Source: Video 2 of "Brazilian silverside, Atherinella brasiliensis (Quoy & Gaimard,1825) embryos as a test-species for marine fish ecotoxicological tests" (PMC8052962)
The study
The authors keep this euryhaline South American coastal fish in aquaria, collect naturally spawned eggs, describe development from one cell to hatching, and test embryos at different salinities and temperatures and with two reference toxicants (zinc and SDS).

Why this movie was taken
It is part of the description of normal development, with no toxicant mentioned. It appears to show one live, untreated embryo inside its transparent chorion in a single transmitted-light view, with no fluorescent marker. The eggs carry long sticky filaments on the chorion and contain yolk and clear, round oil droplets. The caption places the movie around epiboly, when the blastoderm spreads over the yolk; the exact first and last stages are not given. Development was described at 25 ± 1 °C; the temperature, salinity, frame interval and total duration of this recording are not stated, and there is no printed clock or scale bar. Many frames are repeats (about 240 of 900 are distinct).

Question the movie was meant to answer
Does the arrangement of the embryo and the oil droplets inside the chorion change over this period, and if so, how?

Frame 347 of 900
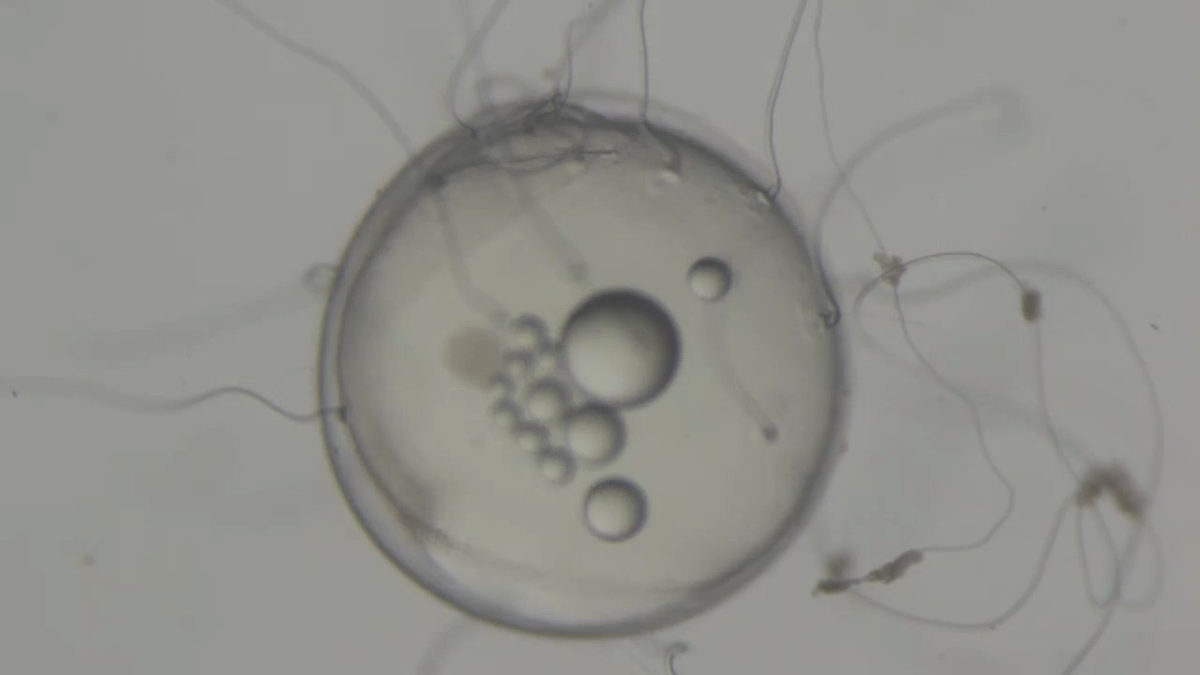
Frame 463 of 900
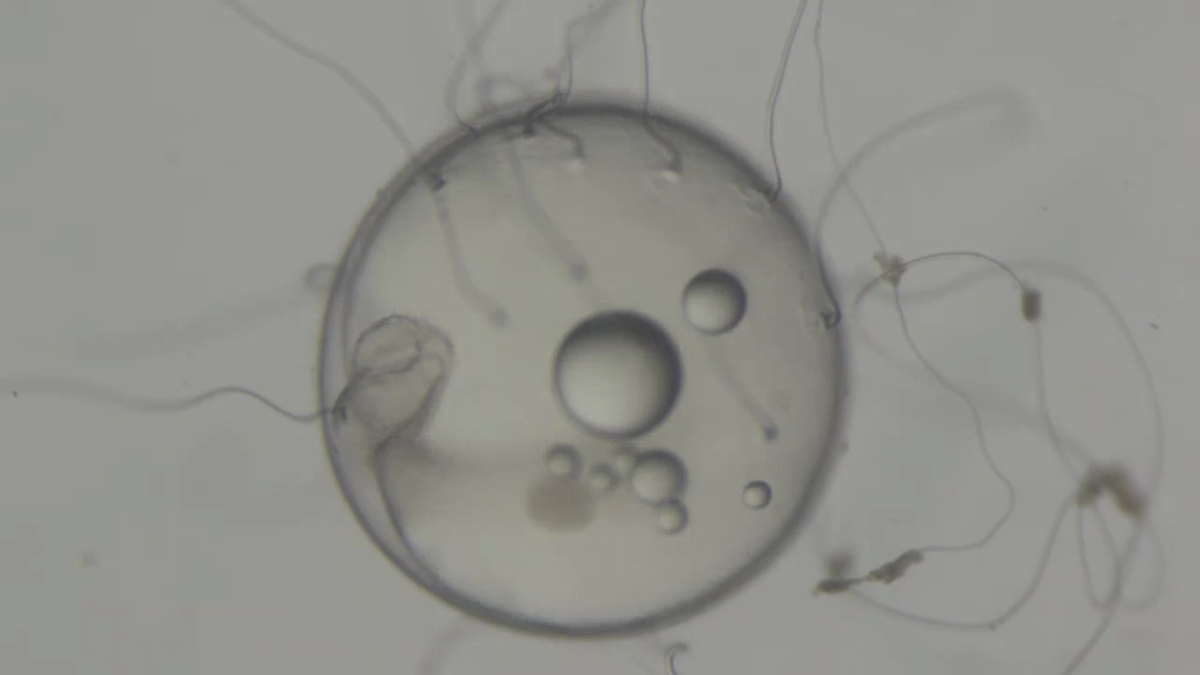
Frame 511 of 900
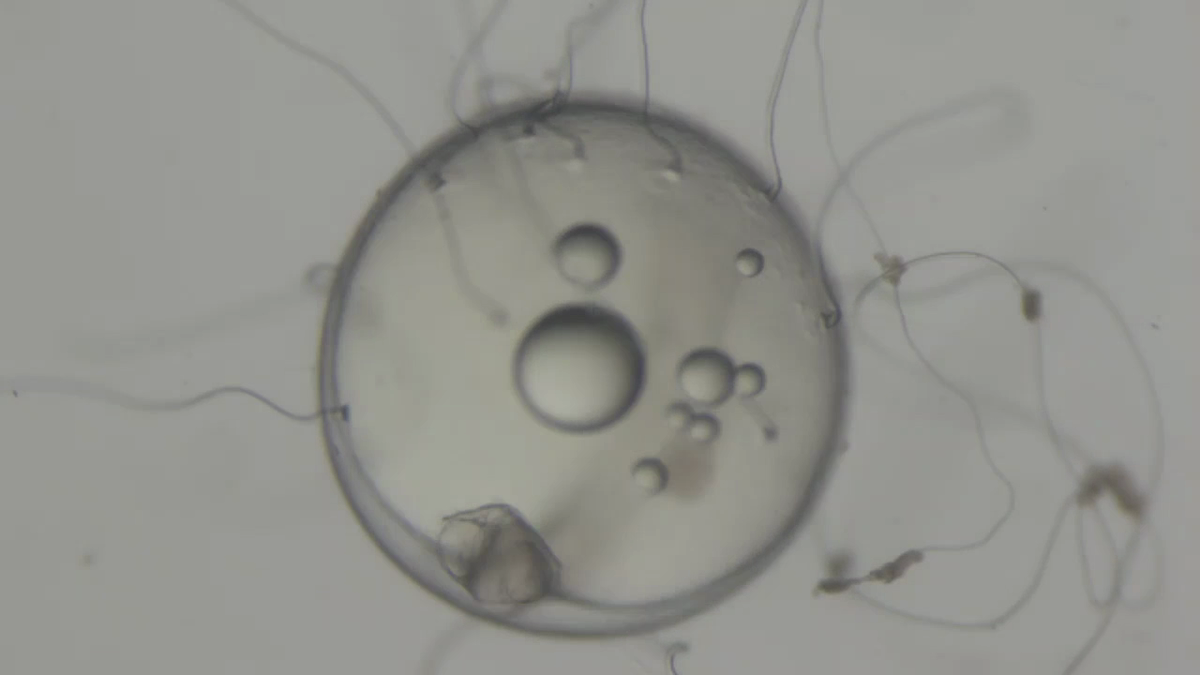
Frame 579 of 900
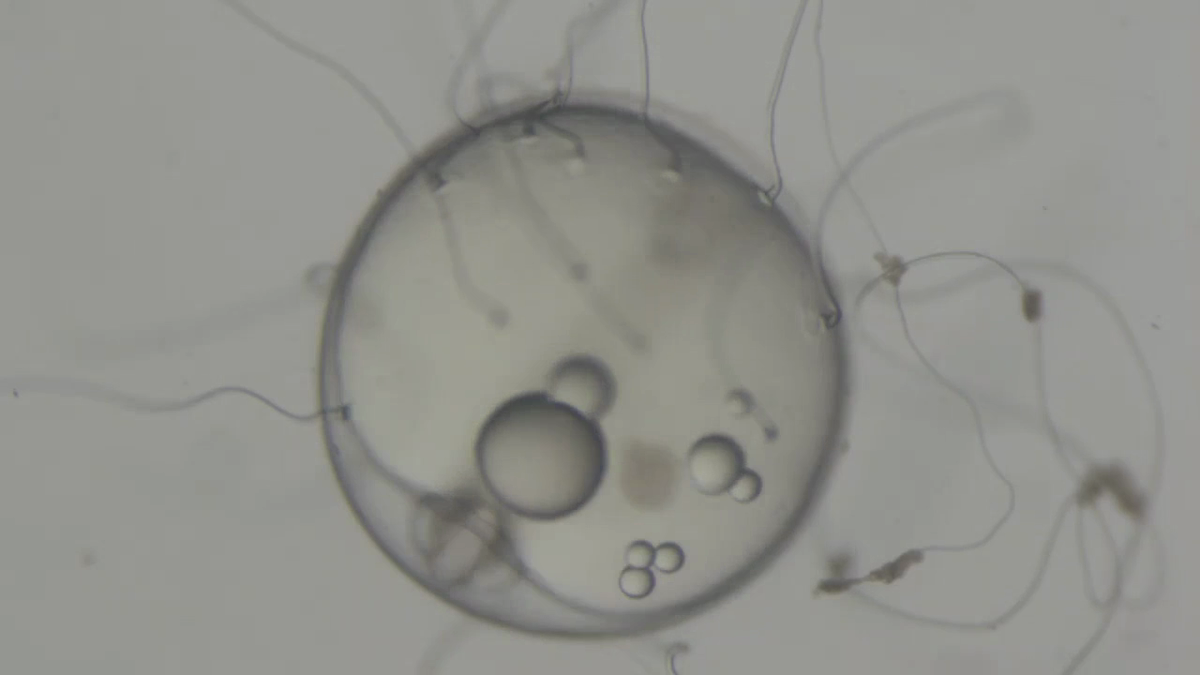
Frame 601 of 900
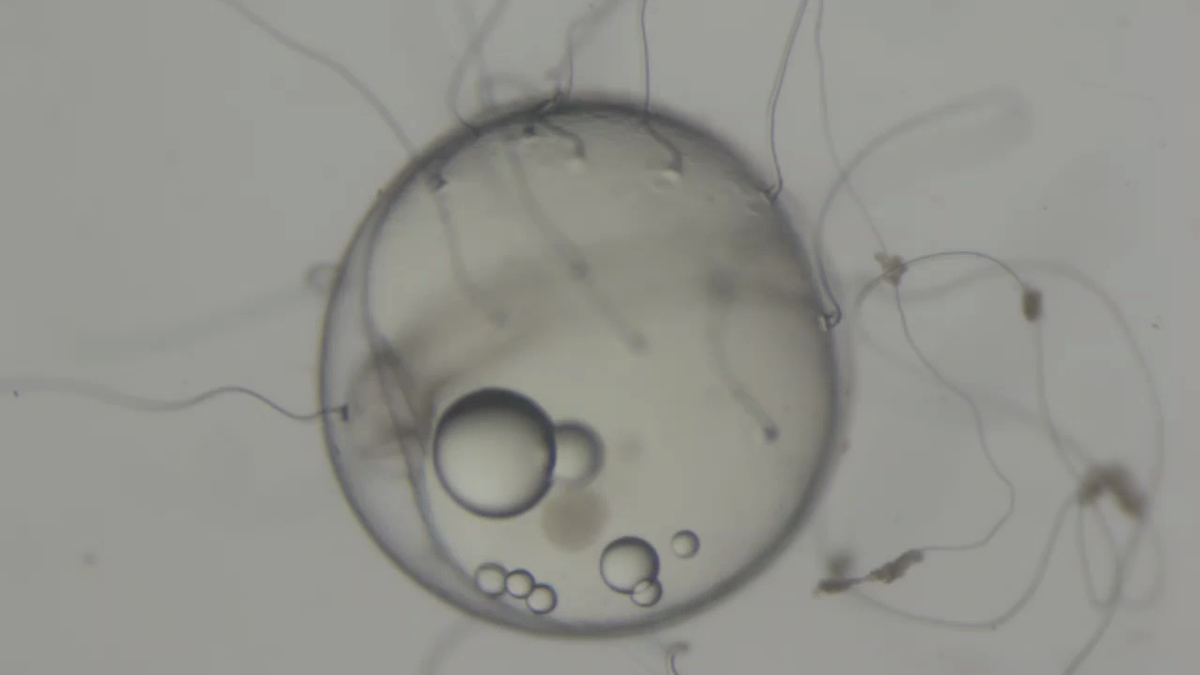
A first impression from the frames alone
Oil in the yolk starts turning, and reverses, before the head does. Seen: one small droplet leaves the cluster around frame 360 and circles the yolk periphery by about 190 degrees between frames 385 and 511. By my eye measurement the head covers only about 135 degrees in that time. From 385 to 411 this droplet moves about 30 degrees while the head moves about 10, and the former vegetal droplet also leads. At the reversal, between 511 and 539, the lone small droplet and the group of three already drift back while the head still advances; the head reverses only afterwards. Inference: flow in the yolk or its surface layer may come first, with the embryo body carried along later. That would place the drive at the yolk and not in the body. Caveat: the animal-pole droplet moves differently from 347 to 385, and tilt changes projected angles.

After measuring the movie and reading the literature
Oil outruns the head, no clear early reversal
In one silverside egg, oil droplets swing further than the head as turning begins, but they do not measurably reverse first: most of their apparent early reversal comes from the whole ball tilting toward one side.

What could not be tested comes first. One camera filmed one embryo, with one start and one reversal, no depth and no tracer in the yolk. The cause of turning is untested; only the order of visible movements is.

The embryo turns inside its chorion, first counter-clockwise, then from about frame 557 clockwise. I placed the head and five oil-side landmarks by hand on key images. The lone droplet outruns the head as the reader said: 31 degrees against 10 at 385-411, 178 against 138 at 385-511. Only 3 of 4 measurable landmarks exceed the head in the first interval and 2 of 4 in the second; a medium droplet turns just 9 and 80 degrees.

At the reversal, only 2 of 5 landmarks turn back early in projection, at 527; two others peak with the head at 557 and one at 591. Fitted as points on the near side of a sphere, the landmarks show the ball tilting 22-28 degrees at 511-541 while still spinning forward. This holds whichever landmark is left out and for three assumed radii. The fit predicts head advances of about 17 and 8 degrees; 15 and 3 were observed. Most of the apparent 30-frame lead is therefore tilt.

Some measurements go against this reading. Corrected spin peaks 1-7 frames before the head in every fit, though click noise gives -4 to +7 frames. The fit is poor across the turn itself, with misses up to 19 degrees at 557-579, and dense tracking is weak there. A short lead is neither shown nor excluded.

The start is the stronger part. At 361-421 fitted oil spin is 59 degrees against 23 for the head, 44-72 whichever landmark is omitted; with noise, the excess is 30-43 degrees. The two then advance nearly equally. Yet the head outline is already coming into view at about 309-355, before the lone droplet separates, and the body edge moves inward. I infer that loosely held droplets slip as the egg content begins to roll. Early head change could instead be growth or focus, and flow in the yolk remains possible.

The paper reports movement and oil reallocation but, in what I read, no order or timing. Hake is the nearest opened case: free oil and rotation inside the chorion. What remains new is a start excess in one embryo. The other movie shows cleavage and cannot test it.

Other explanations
1. Yolk or surface-layer flow starts first and carries the body later. For: start excess of 30-43 deg, robust to omission of any landmark; tilt does not absorb it (head predicted +23 to +28 at 385-411, observed +10); a possible few-frame lead at reversal. Against: head and body edge already changing; landmarks disagree; reversal lead includes zero. About 0.2.

2. The start is also pure projection of one rigid body. For: a head at the rim shows little angular change under tilt. Against: droplet rotation misses the head (predicted 445,221 for a near-side head, observed 495,178) and the body edge (542,527 against 510,500), beyond the modelled click noise. About 0.1.

3. Head extension offsets its turning. For: head changes shape and rolls into view at 347-411. Against: the body edge also turns only about 9 deg at 385-411 (computed by hand from positions). About 0.1, possibly contributing.

4. Buoyancy moves free oil as the ball rolls. For: hake oil drops float free (PMC10959951). Against: gravity along the view axis cannot alone give spin about that axis; gravity direction is not stated. Contributing only, about 0.05 alone.

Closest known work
Nearest opened: PMC10959951 (hake, passages read). Same: oil drop free in the yolk before a syncytial layer traps it, and embryo-yolk rotates within the chorion as mass distribution shifts. Differs: one drop, later stage, gravity-driven, no lead-lag. Left as new: only the measured start excess in one silverside embryo.
PMC8052962 (source, passages opened): same movie and same movement; no order, angles or reversal.
PMC3907431 (mangrove killifish, passages opened): cites Fundulus yolk syncytial layer moving independently of the blastoderm. Differs: epiboly, not turning.
PMC12912265 and PMC8585776 (zebrafish, abstracts in search only, not opened): yolk-cell actomyosin drives epiboly. Differs: not rotation in the chorion.
Rhythmic yolk-layer contractions in medaka are a recalled lead; searches did not turn them up, so it is untested.

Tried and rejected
Free template tracking drifted off small droplets; circle detection missed or invented droplets. Key-frame lag scans gave +4 (381-581), +2 (501-591) and +40 frames (381-501; end of the scan, r 0.90 against 0.58 at zero), none trusted as a delay. Dense tracking gave +4, but an imposed 10-frame delay was read as 13 and closure was poor after 549. The large droplet was left out because it lies near the centre. Turning after 601 was viewed, not measured.

